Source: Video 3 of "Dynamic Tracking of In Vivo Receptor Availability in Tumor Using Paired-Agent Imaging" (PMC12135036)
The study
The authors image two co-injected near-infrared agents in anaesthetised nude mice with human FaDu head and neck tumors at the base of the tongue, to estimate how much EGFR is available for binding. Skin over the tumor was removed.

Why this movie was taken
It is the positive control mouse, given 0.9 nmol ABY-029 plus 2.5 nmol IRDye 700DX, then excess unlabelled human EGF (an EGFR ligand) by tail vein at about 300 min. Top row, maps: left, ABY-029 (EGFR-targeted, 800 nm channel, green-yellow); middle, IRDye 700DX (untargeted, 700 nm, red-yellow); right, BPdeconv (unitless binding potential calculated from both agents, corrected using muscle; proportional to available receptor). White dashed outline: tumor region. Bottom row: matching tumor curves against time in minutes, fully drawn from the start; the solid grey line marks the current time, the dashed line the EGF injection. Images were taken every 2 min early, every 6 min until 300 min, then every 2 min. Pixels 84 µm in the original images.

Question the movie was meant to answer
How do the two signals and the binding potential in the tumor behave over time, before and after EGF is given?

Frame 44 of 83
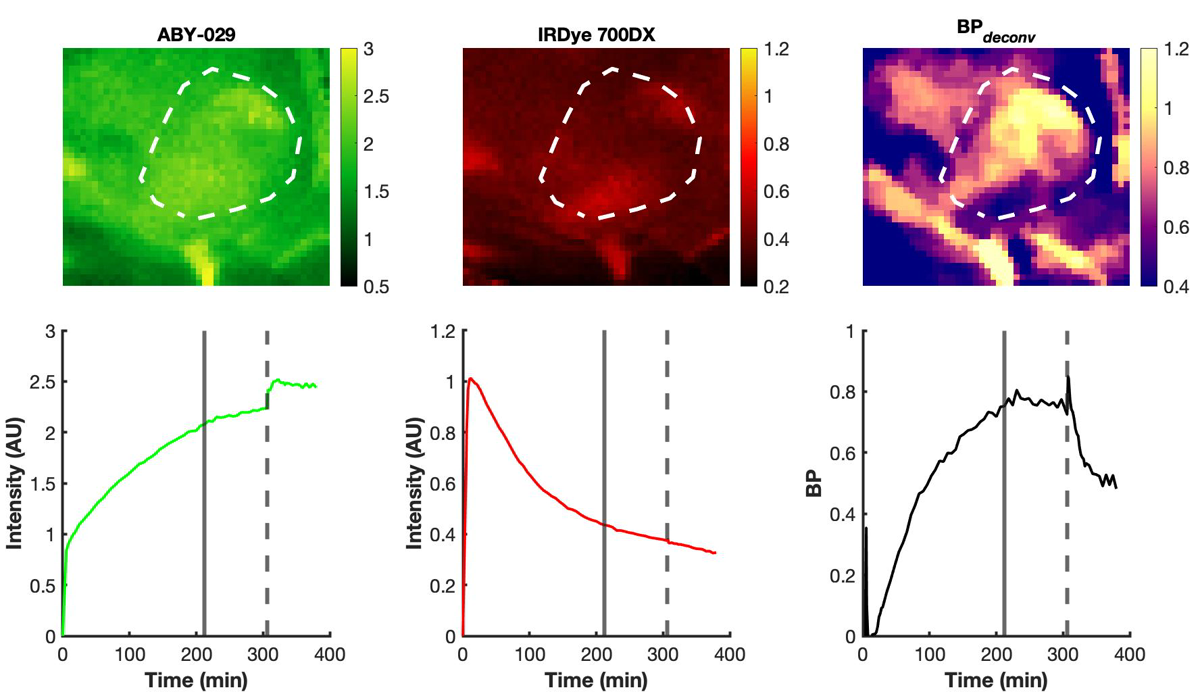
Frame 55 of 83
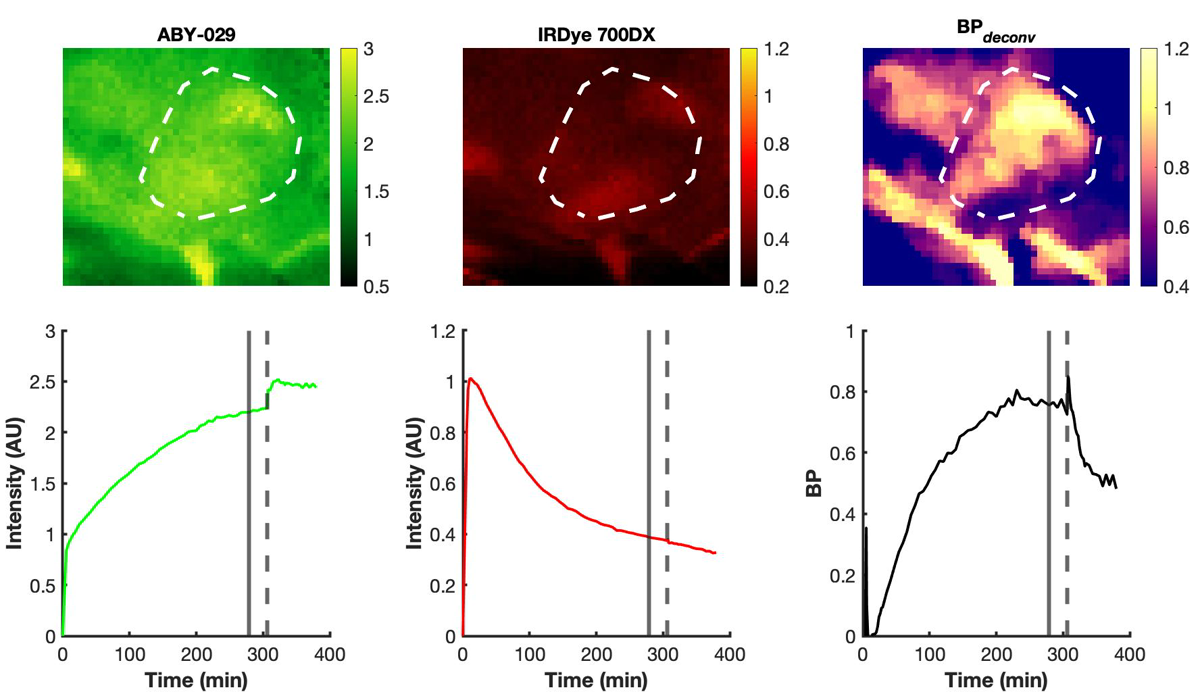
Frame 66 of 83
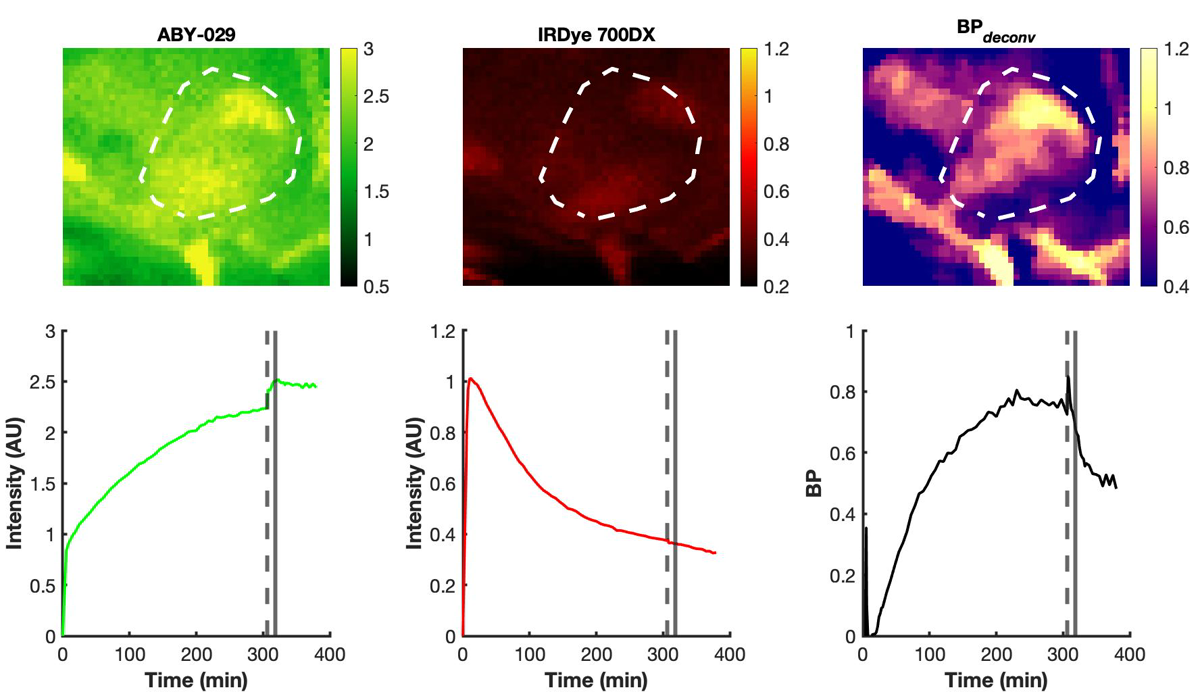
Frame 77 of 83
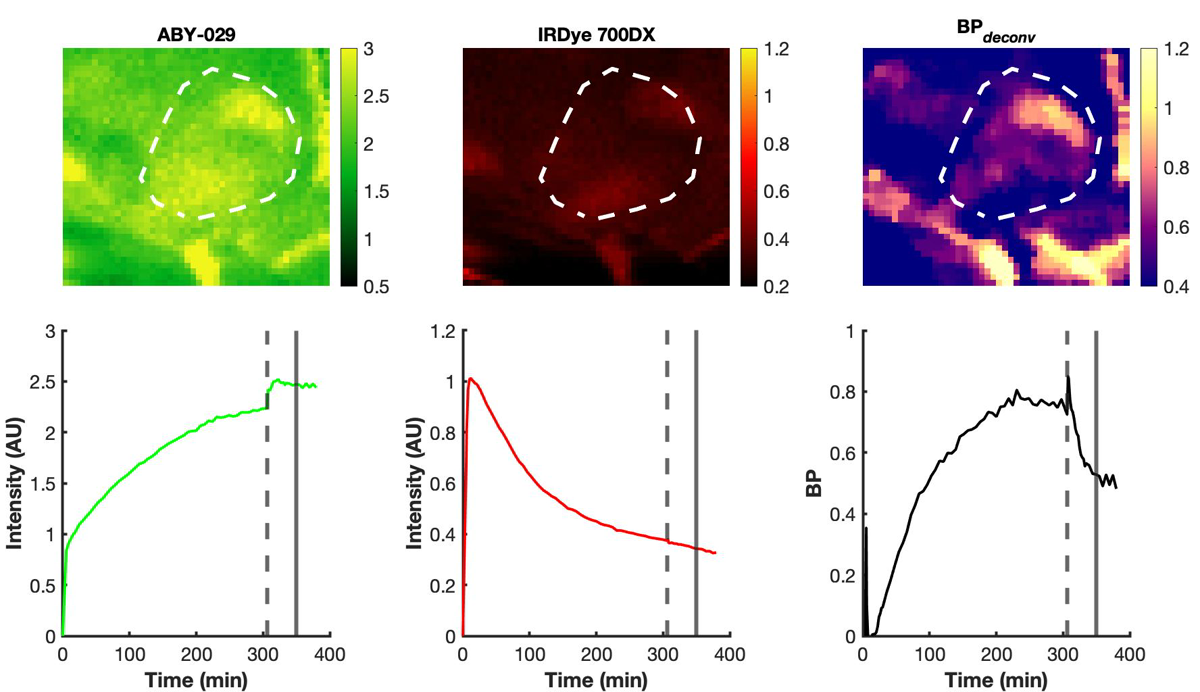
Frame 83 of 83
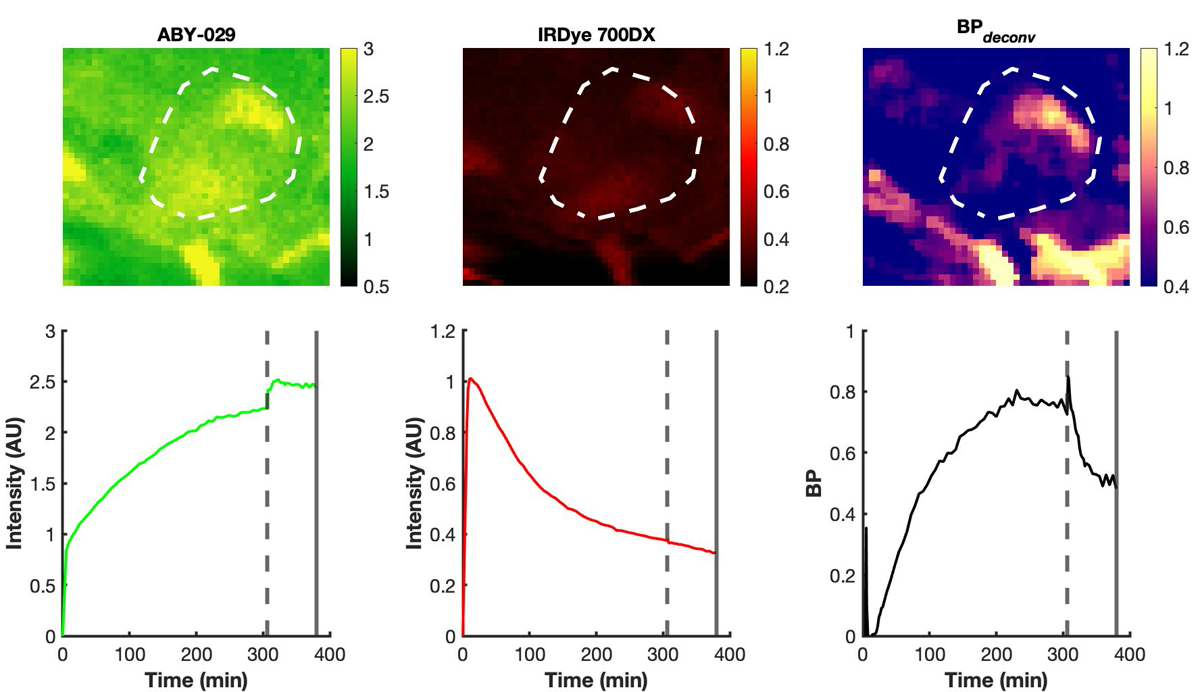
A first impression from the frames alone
Abrupt field-wide ABY-029 step after EGF with no step in IRDye 700DX. Seen: tumor ABY-029 rises from about 2.23 to 2.4 within about one imaging interval and reaches about 2.5 by 318 min. Surrounding tissue brightens too, while IRDye 700DX drains without a break. Earlier notes attribute this to affibody displaced from liver and other EGFR-rich organs. The speed is a problem for that reading: a competitor blocks rebinding but does not accelerate simple dissociation, so release, circulation and extravasation within about two minutes needs a large, weakly held or rapidly exchanging pool. Alternatives (inference): release of affibody held by rebinding in sinusoidal organs, brighter 800 nm dye after unbinding, a vascular response visible mainly for ABY-029 because little 700DX is left in plasma, or a small change of position or illumination in that channel. The notes say the vehicle mouse shows no step, which argues against the injection alone.

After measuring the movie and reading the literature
Tumor dye signal jumps after EGF injection
In one mouse given unlabelled EGF, the EGFR-seeking dye brightened by about 8% across the whole imaged area within one image while the control dye kept fading; the paper already reports such rises and suggests dye is released from receptors elsewhere in the body, but neither that cause nor a handling or lighting change in the first jump has been tested.

What cannot be tested comes first: there are no plasma or organ samples, no non-binding 800 nm dye, and the leg muscle is outside the movie. The cause of the step is therefore inferred.

The jump itself is real in the EGF mouse. Tumor ABY-029 goes from 2.24 to about 2.41 around the injection line and to 2.52 by 321 min, while IRDye 700DX keeps falling. In the maps the change from frame 59 to 60 is +8.1%; no other change from frame 32 on exceeds 3.2%. The image does not move. 700DX shows a one-frame +1.3% blip but no lasting step.

A rise after blocking occurs in 2 of 2 blocked movies and 0 of 1 vehicle movie; the one-frame step in only 1 of 3, because the Z03115 mouse ramps over 10-20 min. The rise is in the paper: text, Fig 2 and graphical abstract show it in tumor and muscle, absent in 700DX and after PBS. The authors propose release of ABY-029 from EGFR in other organs. Independent work describes the liver as a depot releasing anti-EGFR affibody. I put this at about 75% for the overall rise. It was not significant in the lower-dose EGF tumors, and a HER3 affibody blocking study saw no blood increase.

The reader's doubt about speed is partly justified. At frame 60 the percentage increase is almost the same everywhere: 8.5, 8.8, 8.4 and 7.8% from lowest to highest binding potential. That argues against dye brightening on unbinding and against an additive glow, and fits an 800 nm gain or lighting change. BPdeconv spikes by about the tumor step, without clear counterpart in group BPratio plots. Against a pure gain change, the pattern is already less than proportional by frames 61-62, the early vascular map adds about 3 SE, the rise continues, and the Z03115 mouse's gradual ramp was also independent of binding potential at first (about 6%). One further positive mouse seems to rise abruptly in Fig 2D.

Later the pattern reverses: dim corners end near +21%, tumor near +10-12%. This early-uniform, late-uneven sequence is what I did not find described. It rests on two mice with different blockers.

So: observation confirmed, overall rise and its likely cause already in print, abruptness unresolved. Muscle values at frames 59-61 from the original images would show whether the step was local or shared; plasma sampling would test release.

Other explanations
1. 800 nm gain or illumination change. FOR: near-uniform percentage, no lasting 700DX step; BPdeconv spikes 0.73 to 0.856, i.e. (1+BP) x1.073, about the tumor step, while group BPratio plots show no obvious spike, which fits muscle changing too; individual mice cannot be matched between plots. AGAINST: slope falls below proportional by frames 61-62, vascular map adds explanatory power, the level is kept and keeps rising, vehicle mouse has no step. About 35% as contributor; under 10% for the whole rise.
2. Position, height or focus. AGAINST: no lateral shift, no lasting 700DX step. The +1.3% one-frame 700DX blip leaves a small effect (1-2%) possible. About 3% as main cause.
3. Additive stray light from organs if foil moved. AGAINST: dim and bright tissue gain equal percentages and only weak gradients are seen. About 5%.
4. Dye brightening on unbinding. AGAINST: no increase with BP (8.5% lowest class, 7.8% highest). It would still be hard to exclude a uniform effect. About 4%.
5. EGF vascular response. FOR: EGF caused hypotension in clinical studies cited in PMC6162391; vascular-map coefficient is positive. AGAINST: Z03115 also gives a rise; tissue 700DX unchanged. About 5% for the rise, 10% for the extra speed.
6. Fast-exchanging depot held by rebinding: a version of displacement, not excluded, not testable here.

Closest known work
Nearest: PMC12135036 (source, opened in full): same rise, same controls, same displacement idea. Left as new: only the speed and spatial pattern of the first minutes.
PMC6162391 (opened, passages): anti-EGFR affibody ZEGFR:2377, equal affinity for human and mouse EGFR, slow internalisation, liver as a depot releasing affibody into blood. Same mechanism; no mid-scan displacement.
PMC6494909 (opened, passages): unlabelled HER3 trimer lowers liver uptake of labelled monomer, but by co-injection, and blood did not rise (0.63 to 0.15 %ID/g at 1:6), which does not support a simple blood increase.
PMC5700124 (opened, passages): unlabelled yohimbine failed to lower brain tracer because displaced plasma-protein binding raised free tracer. Same masking principle, different pool.
PMC7532673 (not opened; search abstract only): paired-agent tomography of EGFR availability after antibody.

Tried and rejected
Drift by registration: none at the step. 700DX as geometry control: no lasting step, one-frame +1.3% blip. First-pass 700DX as vascular predictor: a minor but about 3 SE positive contribution to the step in the EGF mouse, none at the matching phase in the test mouse. Step by BP class: no increase with BP. A check failed on the vehicle movie, used a window before the test-mouse rise, and its line times were biased; its test-mouse step values were not used. Times come from curve columns and line gaps. The a check vehicle window was slightly early, but a check frames 60-62 show no step. Pixels near the top of the colour scale were excluded as possibly clipped. Could not be run: same-frame muscle change in this mouse (muscle not in the movie), plasma, organs, non-binding 800 nm control.

